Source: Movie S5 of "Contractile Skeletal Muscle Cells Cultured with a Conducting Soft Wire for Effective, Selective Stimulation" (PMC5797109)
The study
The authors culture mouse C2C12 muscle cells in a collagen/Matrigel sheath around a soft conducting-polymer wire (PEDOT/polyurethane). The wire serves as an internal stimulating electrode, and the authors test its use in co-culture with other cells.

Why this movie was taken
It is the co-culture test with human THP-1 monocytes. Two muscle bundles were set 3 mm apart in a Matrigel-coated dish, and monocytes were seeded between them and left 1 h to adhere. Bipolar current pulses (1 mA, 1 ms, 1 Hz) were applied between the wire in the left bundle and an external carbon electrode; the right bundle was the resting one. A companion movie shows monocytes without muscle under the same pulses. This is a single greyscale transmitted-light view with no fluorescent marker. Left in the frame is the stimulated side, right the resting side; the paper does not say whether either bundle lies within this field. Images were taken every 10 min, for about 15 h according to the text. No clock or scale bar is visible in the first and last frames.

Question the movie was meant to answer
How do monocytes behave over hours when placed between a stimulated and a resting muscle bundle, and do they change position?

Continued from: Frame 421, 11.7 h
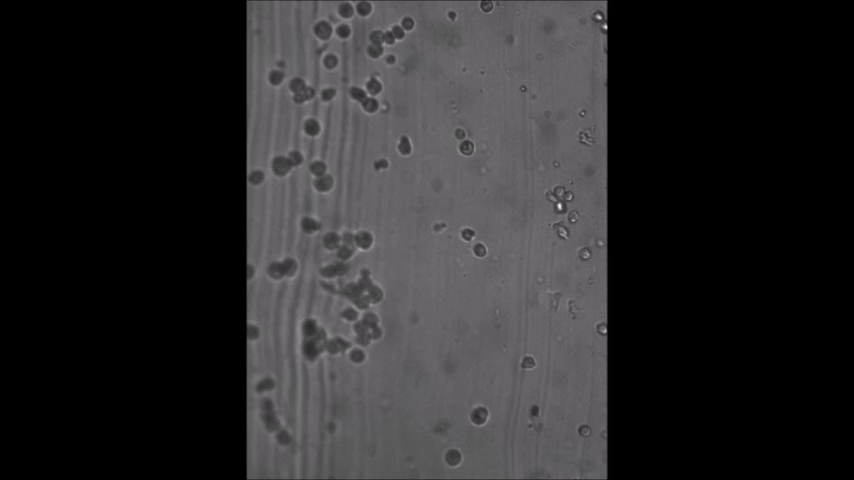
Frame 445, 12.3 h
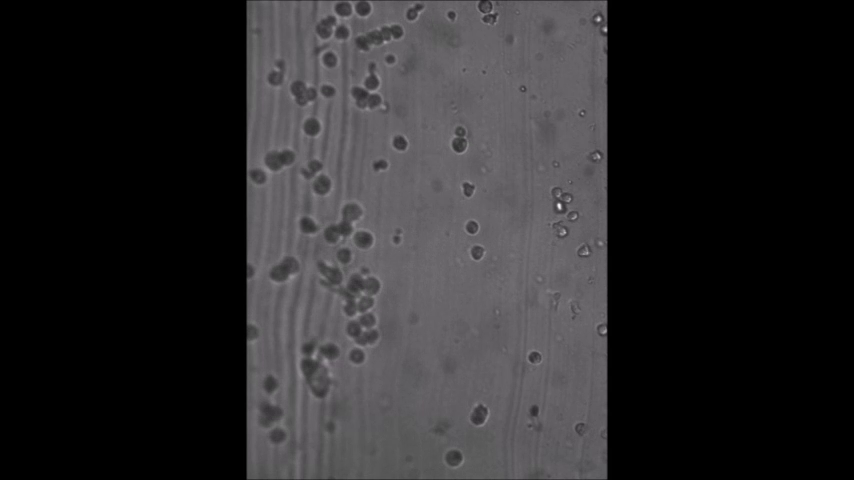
Monocytes still leave contacts and travel toward the stimulated side. One member of the compact resting-side group stretches away, leaving three cells, then crosses about six diameters in two intervals before slowing alone in mid-gap. It is round while fast, and as it slows it puts out a narrow point along the gap and turns angular, as an actomyosin-driven cell changing polarity might.

Other moves run across or against the bias. The ragged body becomes compact and continues toward the resting side and along the gap, extending its probably self-propelled reversal. The former central aggregate opens into a column as neighbours slide and dock. Yet the small faint body, with the speck that had reached it, drifts about three diameters toward the stimulated side in uneven steps before the two draw apart again, so a passive contribution persists.

The granular mass draws out along the gap and exposes a pale, thin-bordered lobe beside dark units. This weakens my purely healthy-cluster reading: a swollen, dying cell or large bleb is probably included, though a thinly spread cell is possible.

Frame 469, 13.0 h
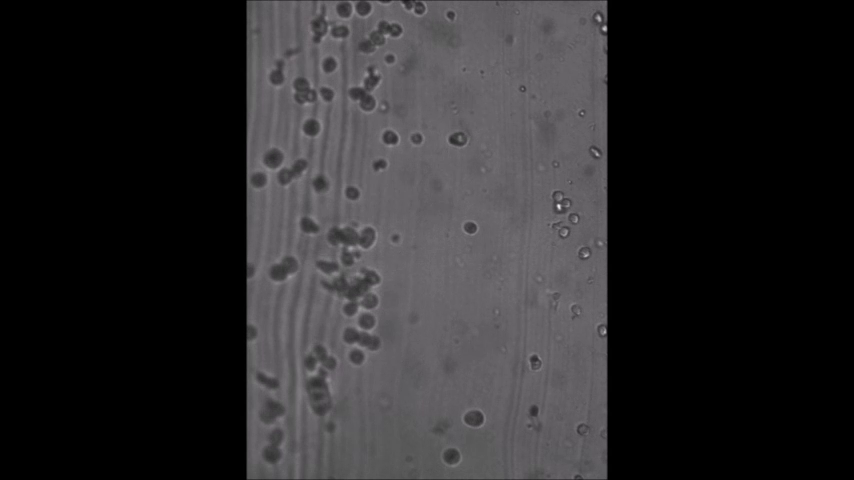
Monocytes still release and sprint toward the stimulated side, and neighbours differ sharply in when they let go. Of three mid-gap cells lined up along the gap, the recent arrival moves off first, and the long-anchored cell at the other end sprints one interval later, while the middle one stays, briefly oval and then round again. The first crosses about eight diameters in three intervals, oval at its fastest, and ends alone; the other covers about five in one interval and probably docks on the central aggregate in the next. A cue or flow shared by all three cannot alone explain the middle cell, so adhesion state, or the cell's own condition, probably sets the timing. Higher up, a small monocyte leaves the larger partner that had docked on it about two hours earlier and stops just short of another cell.

The faint small body stays put while its former speck continues toward the stimulated side and is lost, so even passive-looking material stalls and moves unevenly.

Near the stimulated side, a pair separates along the gap, and its smaller member meets a two-lobed neighbour coming the other way. The granular mass now shows dark bands across its pale lobe. This revives a stack of overlapping cells over one swollen cell, though a fragmenting dying cell remains possible.

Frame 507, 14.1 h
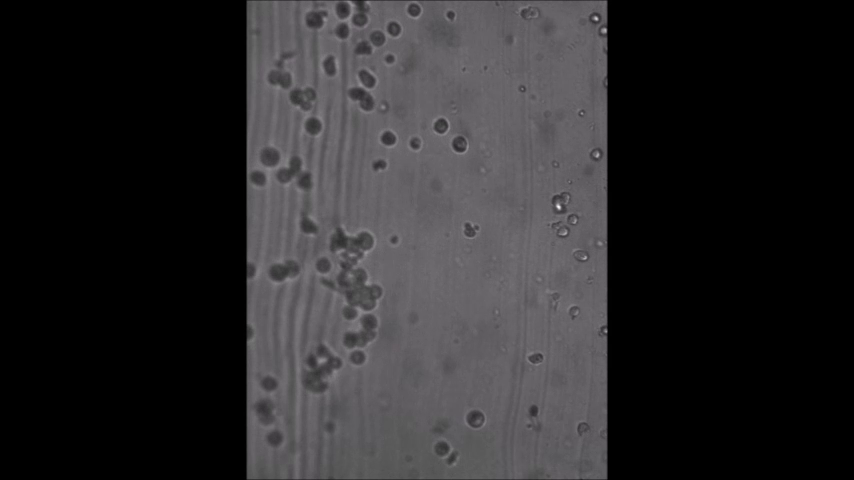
Monocytes still run toward the stimulated side, but some now probably die. The middle mid-gap cell, left behind when its neighbours ran, stays round for half an hour, then within one interval becomes a small dark body with beaded lobes and does not recover or travel. This fits apoptosis: dying THP-1 cells bleb and extend beaded protrusions that shed apoptotic bodies (PMC4490561), though no viability marker confirms it here. A different, recently arrived ragged cell low on the resting side also strings into lobes but then compacts into one smooth oval with little net movement, so it is probably a live cell remodelling its cortex. The ragged traveller near the resting edge has stopped and become smooth and round.

In the upper mid-gap, a second monocyte appears beside an oval one within one interval. The oval cell keeps its size, so a fast arrival is likelier than division.

Near the stimulated side, one monocyte crosses about six diameters in three intervals, bypasses a group and leaves the field. The granular mass shortens against its neighbours, which close into a ring, perhaps through contractile contacts; its changing pale and dark parts leave its identity unresolved.

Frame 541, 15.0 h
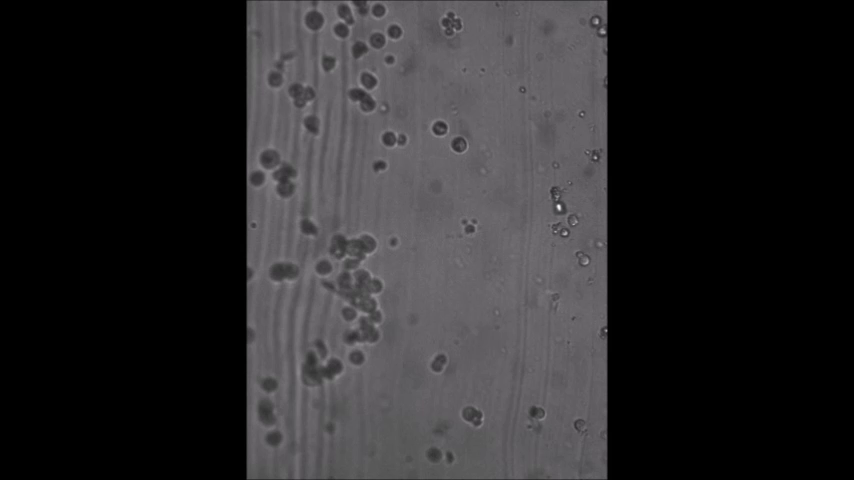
Monocytes still release, sprint and dock toward the stimulated side, but death is now better supported. The beaded mid-gap cell separates into three small bodies that stay put, as apoptotic fragments would. The former ragged traveller, lately round and still near the resting edge, turns granular within one interval and does not recover. Its move against the bias therefore ended in probable death, and its earlier ragged outline may have been injury as much as protrusion.

Live-looking cells keep relaying: one from the resting side crosses about eleven diameters in three intervals, most of it in a single sprint, and probably joins the central aggregate. The other ragged cell, which had remodelled in place low on the resting side, becomes two-lobed and runs about six diameters toward the stimulated side, so its stringing was reversible, unlike the mid-gap cell's. Higher up, another ragged body runs several diameters, meets a small dark cell and forms a many-lobed rosette, which may be a cell cluster or fragmenting cells. At the very end, the large low-gap monocyte that has stayed anchored throughout gains a lobed neighbour or outgrowth.

Over 15 h the bias persists, with pauses and reversals. This view alone cannot assign it to muscle signals, current, flow or substrate.

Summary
THP-1 monocytes on Matrigel alternate between anchored and mobile states. At 0.0 h most are round and already denser toward the stimulated bundle. From about 0.5 h, mobile cells travel mainly toward that side in sprints and pauses, at times four to seven diameters per 10 min interval, while neighbours stay put. Contacts with other cells delay them: they dock, squeeze past or leave (2.3–4.5 h), probably through changing adhesion and actomyosin contractility. Mid-gap cells thin out from about 20 to about 10 within five hours. The stimulated half does not gain cells overall, because many leave the field; those that stay rearrange, loosening at 4.5 h and forming a column by 15.0 h. Some cells go the other way: a two-lobed cell or pair at 5.4 h, one member of a separating pair at 8.3 h, and a cell re-entering near the stimulated edge at 10.7 h. Such moves suggest self-propulsion, but specks drifting with the bias at about one cell diameter per interval (7.0, 11.7 h) suggest passive transport contributes. By 14.1–15.0 h some cells break into beaded or granular bodies, probably dying. A few anchored cells barely move throughout.

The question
Partly. Monocytes do change position. Among isolated cells outside the crowded zone, 77% of the 73 larger steps (over about 0.7 diameter) had a component toward the stimulated side; 60% pointed within 45° of it and 7% directly away. In the companion movie without muscle, cells also shuffle and cluster over 10 h, but 31% of 35 such steps pointed that way and 23% the opposite way, close to chance. This argues against the pulses alone steering cells, but it is one small control in a flatter field. The clearest runs precede 0.5, 3.0, 5.4 and 15.0 h. The movie does not show why. The bias appears by 0.5 h, early for a new protein gradient across 3 mm, and cells were denser there at the start. Muscle signals, flow or a sloping gel could all contribute. An unstimulated co-culture and a swap of the stimulated side are needed.

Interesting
1. Neighbouring monocytes release at different times (4.5, 13.0 h), so adhesion may gate migration more than the shared cue does. I am fairly sure of the behaviour, less of the cause: the mid-gap cell left behind at 13.0 h fragments within an hour, so poor health may also hold cells back. Imaging actin and integrins live, and blocking integrins or myosin II, would test this.

2. Specks too small to be monocytes move with the bias (7.0, 11.7 h), and focus differs across the field, so flow or a tilted gel may carry loosely attached cells. The specks are several times slower than sprinting cells. I am moderately sure passive transport contributes. Inert beads, fixed monocytes, a rotated dish and a height map would test this.

3. An isolated mid-gap monocyte beads by 14.1 h and lies in three pieces by 15.0 h, as apoptotic THP-1 cells can (PMC4490561). A ragged cell that had moved toward the resting side rounds up and then turns granular there. Another ragged cell recovers and runs, so beading alone is not proof of death. I am moderately sure of death for the first, less for the second. The cause could be current, culture stress or ordinary turnover. Annexin V and caspase reporters, with and without pulses and muscle, would separate these.

